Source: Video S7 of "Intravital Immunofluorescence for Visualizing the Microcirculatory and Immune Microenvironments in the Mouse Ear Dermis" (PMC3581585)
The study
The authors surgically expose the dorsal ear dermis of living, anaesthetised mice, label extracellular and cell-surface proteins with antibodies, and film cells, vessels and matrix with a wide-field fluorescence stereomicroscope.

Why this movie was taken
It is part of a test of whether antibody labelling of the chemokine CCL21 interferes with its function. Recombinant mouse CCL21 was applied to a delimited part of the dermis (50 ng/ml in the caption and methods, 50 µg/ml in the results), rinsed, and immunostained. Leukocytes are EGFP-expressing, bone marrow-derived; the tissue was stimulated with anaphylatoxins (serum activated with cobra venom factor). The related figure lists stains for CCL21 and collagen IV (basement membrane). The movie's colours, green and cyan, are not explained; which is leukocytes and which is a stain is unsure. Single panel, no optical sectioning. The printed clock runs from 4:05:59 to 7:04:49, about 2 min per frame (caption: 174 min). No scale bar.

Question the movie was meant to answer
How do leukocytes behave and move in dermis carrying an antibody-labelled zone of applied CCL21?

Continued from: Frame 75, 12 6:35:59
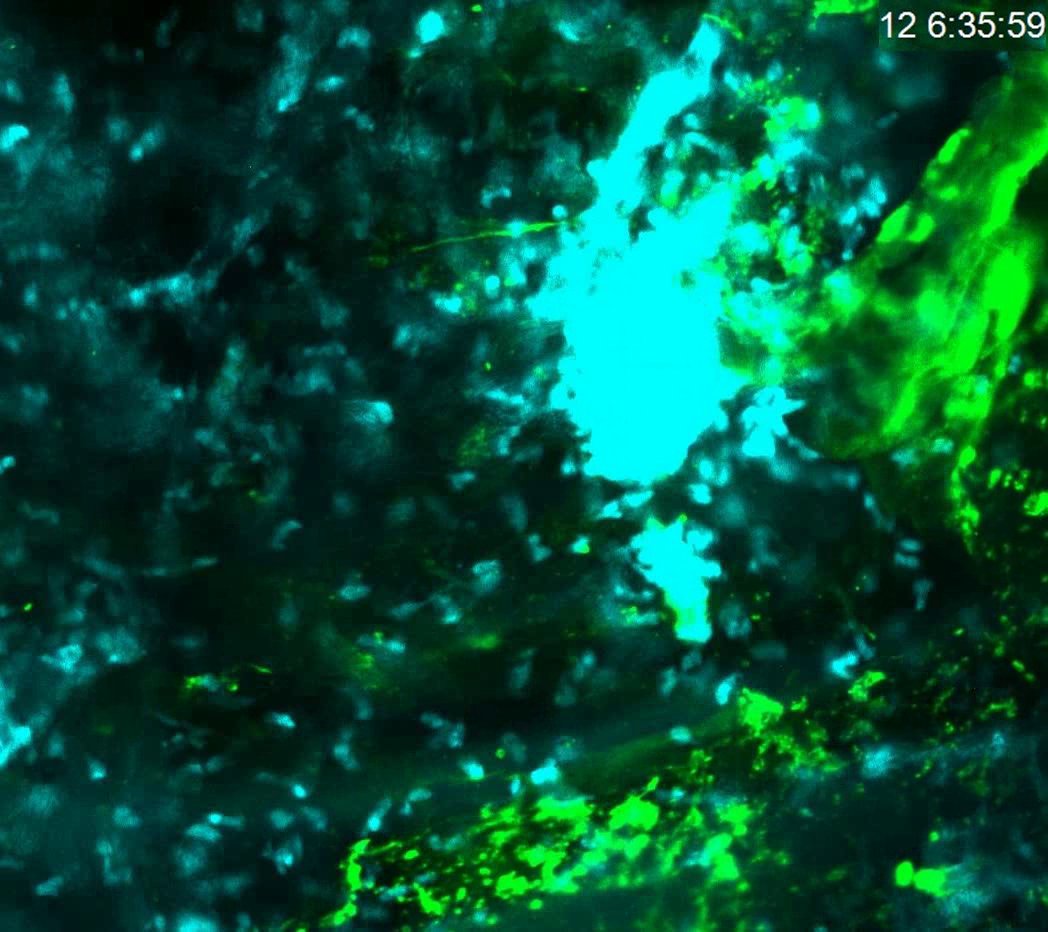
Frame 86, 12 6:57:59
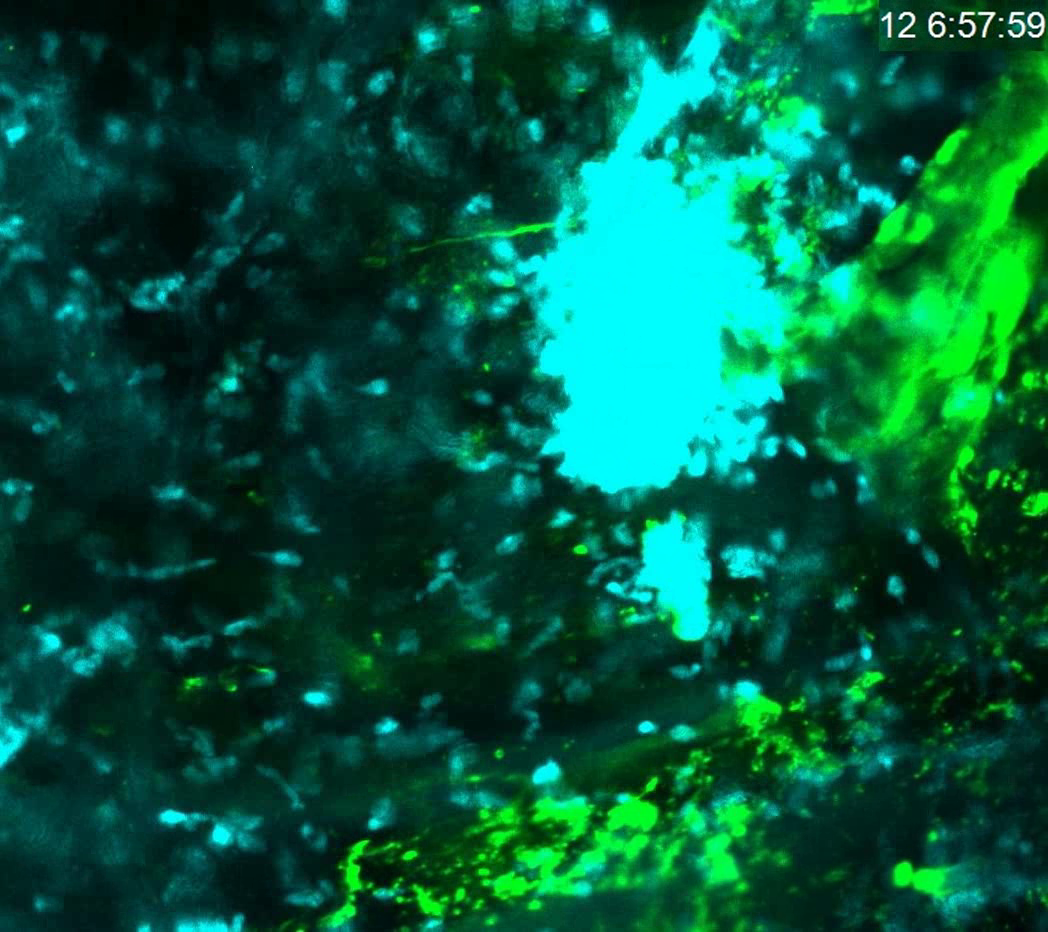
The main aggregate is growing again after a period of mostly exchanging cells at its edges: its saturated area rises by about a fifth from 6:36 to 6:58. From about 6:40, leukocytes gather beside the small granular patch. By 6:54 they touch the mass as lobes, and by 6:58 its edge has advanced over that ground while fewer cells remain in front. On the opposite flank, the small spiky cluster joins the side of the mass by 6:40, and more cells later crowd its lower corner. There the cells also cover more of the round granular deposit, about half of the stain in its far part by 6:58. Cells fill the notches below the thick rod as well, probably burying its lower end. Glare adds width, but individual cells at the margin support real recruitment, perhaps through continuing LTB4 relay or C5a.

The coat on the short stained rod shows no lasting growth: it narrows by 6:44, bristles with cells until 6:54, then becomes compact with a separate group beside it. Holding there is probably dynamic. The large stained band still gathers few cells while the round deposit fills, so accumulation differs between stained sites, and nearness to the aggregate may matter as much as the stain.

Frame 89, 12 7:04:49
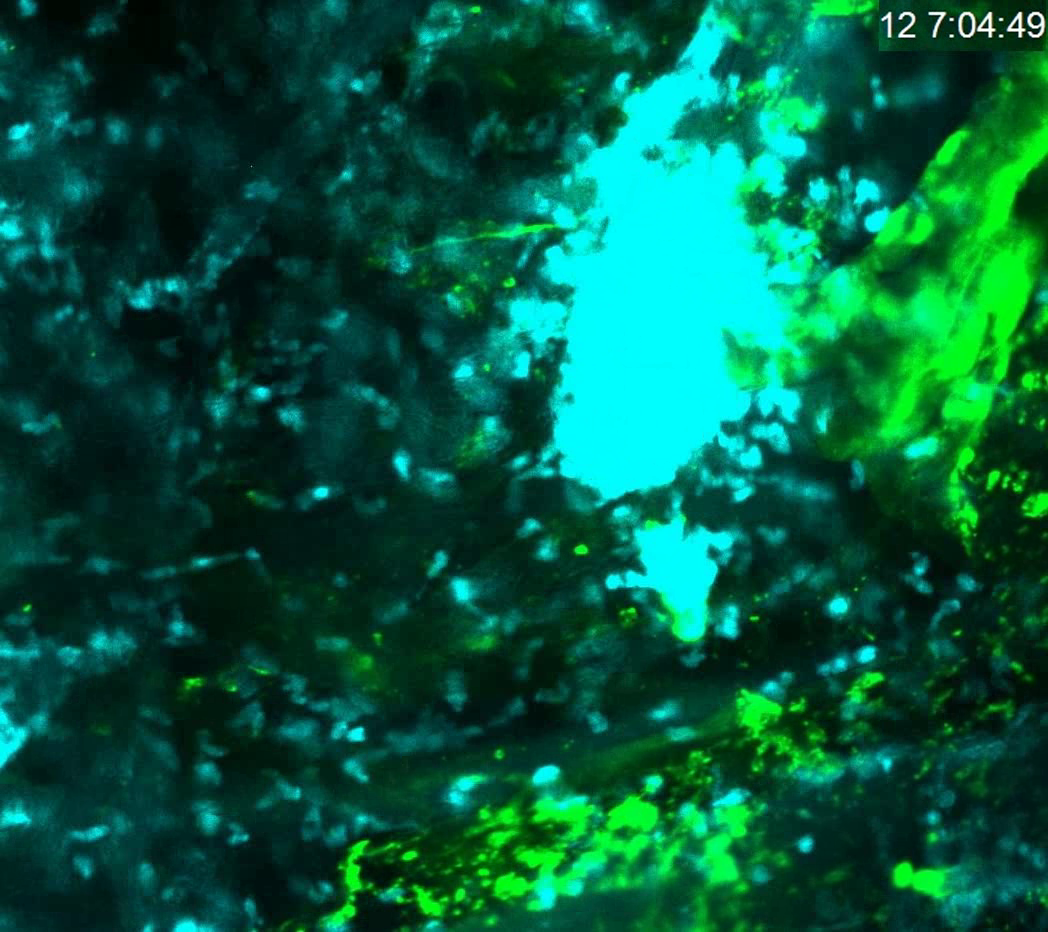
Leukocytes are still shifting around the main aggregate at the end of the movie, with net gain at two places. Where it meets the thick rod, cells fill in the neck and thicken the junction by 7:02, and it stays broad at 7:05. On the opposite flank, cells advance over the round granular deposit, so that leukocyte signal covers about two-thirds of the stain in its far half by 7:05, part of it glare. The patch-side advance is not fully held: a rounded cluster against the mass at 7:00 loosens into separate cells by 7:02, and another group gathers lower down by 7:05 while the edge lies slightly back.

On the short stained rod, the coat turns spiky, then broadens at its upper end, leaving stain visible at the lower tip. Cells probably move over it or exchange with neighbours.

Overall, leukocytes stay motile beside antibody-labelled protein and crowd onto the stain nearest the aggregate, while the large stained band still gathers few. Any CCL21 effect seems local and is not separable here from C5a or swarm-type signals; without an unlabelled control, this movie cannot show that antibody leaves CCL21 function intact.

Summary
Living mouse ear dermis is a fibrous matrix through which leukocytes crawl, guided by soluble attractants such as C5a and by chemokines held on matrix, such as CCL21. At 4:06 the central dermis held few cells. By 4:32 motile, shape-changing bodies, most likely EGFP leukocytes, had entered it, while stained bands and clumps stayed in place, and a first file of cells marked a line below the thick rod. From about 4:52 cells outlined a short tube there, blunt below and continuing above as a narrow arm, and by 5:12 they had packed it. From about 5:25 the aggregate spread beyond that outline, and by 6:16 it had joined the thick rod above. Groups beside the small granular patch repeatedly gathered, merged with the mass or loosened. Leukocytes first touched the short stained rod at 4:58 and coated it between 5:25 and 6:16. From 5:25 they also invaded the round granular deposit beside the tube, until their signal lay over about two-thirds of the stain in its far half at 7:05. Growth of the main mass paused between 6:17 and 6:36, then its saturated area rose by about a fifth. Sustained local recruitment, perhaps through a neutrophil-type LTB4 relay, fits this, but cell type and signals are unknown, and saturation exaggerates the width.

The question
The movie answers this partly. Leukocytes stay motile for three hours in dermis containing stained protein, and they accumulate strongly but selectively. The 4:52, 5:59, 6:36 and 7:05 frames show the aggregate building around the tube, then cells covering the short stained rod and the round granular deposit. An early cluster beside the branching tube also sits on a faint stained patch. The large stained band and the lower granular clumps, farther away, gather only scattered cells. So antibody labelling does not keep cells off the stain, but stain alone does not predict accumulation, and nearness to the aggregate may explain the difference. The CCL21 zone is not marked, the stain could be collagen IV, and anaphylatoxins act at the same time. In companion movies from the study, few transfused leukocytes appear in the dermis without anaphylatoxin and many with it, so the influx itself needs no added CCL21. In another, at 1 ng/ml CCL21, the caption reports cells going to the native chemokine on a collecting lymphatic instead of the treated zone. If these cells are neutrophils, CCR7 need not be their guide: neutrophil exit from inflamed skin through lymphatics did not depend on it (PMC4479041). With no unlabelled or CCL21-free control, the movie cannot show whether cells follow CCL21 or whether antibody alters its function.

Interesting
First, the aggregate starts on one short tube and then outgrows it (4:30 to 5:59). The tube could be a damaged vessel, a blind-ended lymphatic or a follicle sheath releasing a local cue. The site is clear, its identity unknown. LYVE-1, CD31 and keratin staining would identify it, and Ly6G labelling with LTB4-receptor blockade would test for swarming.

Second, cells cover the short stained rod and the round granular deposit progressively but largely spare the large band. The first two may present an accessible ligand, or simply lie in the path of cells drawn to the mass. I am fairly confident of the accumulation, but not of direct contact. Confocal sectioning, CCR7-deficient cells and isotype-antibody controls would help.

Third, small clusters beside the granular patch form and dissolve repeatedly while the main mass persists. They may be staging groups captured by a stronger signal; neutrophils elsewhere leave one cluster and re-route to another during transient swarming (PMC9038224). The repetition is visible, but transfer of individual cells is uncertain. Photoconverting patch-side cells and tracking them in depth would test this.

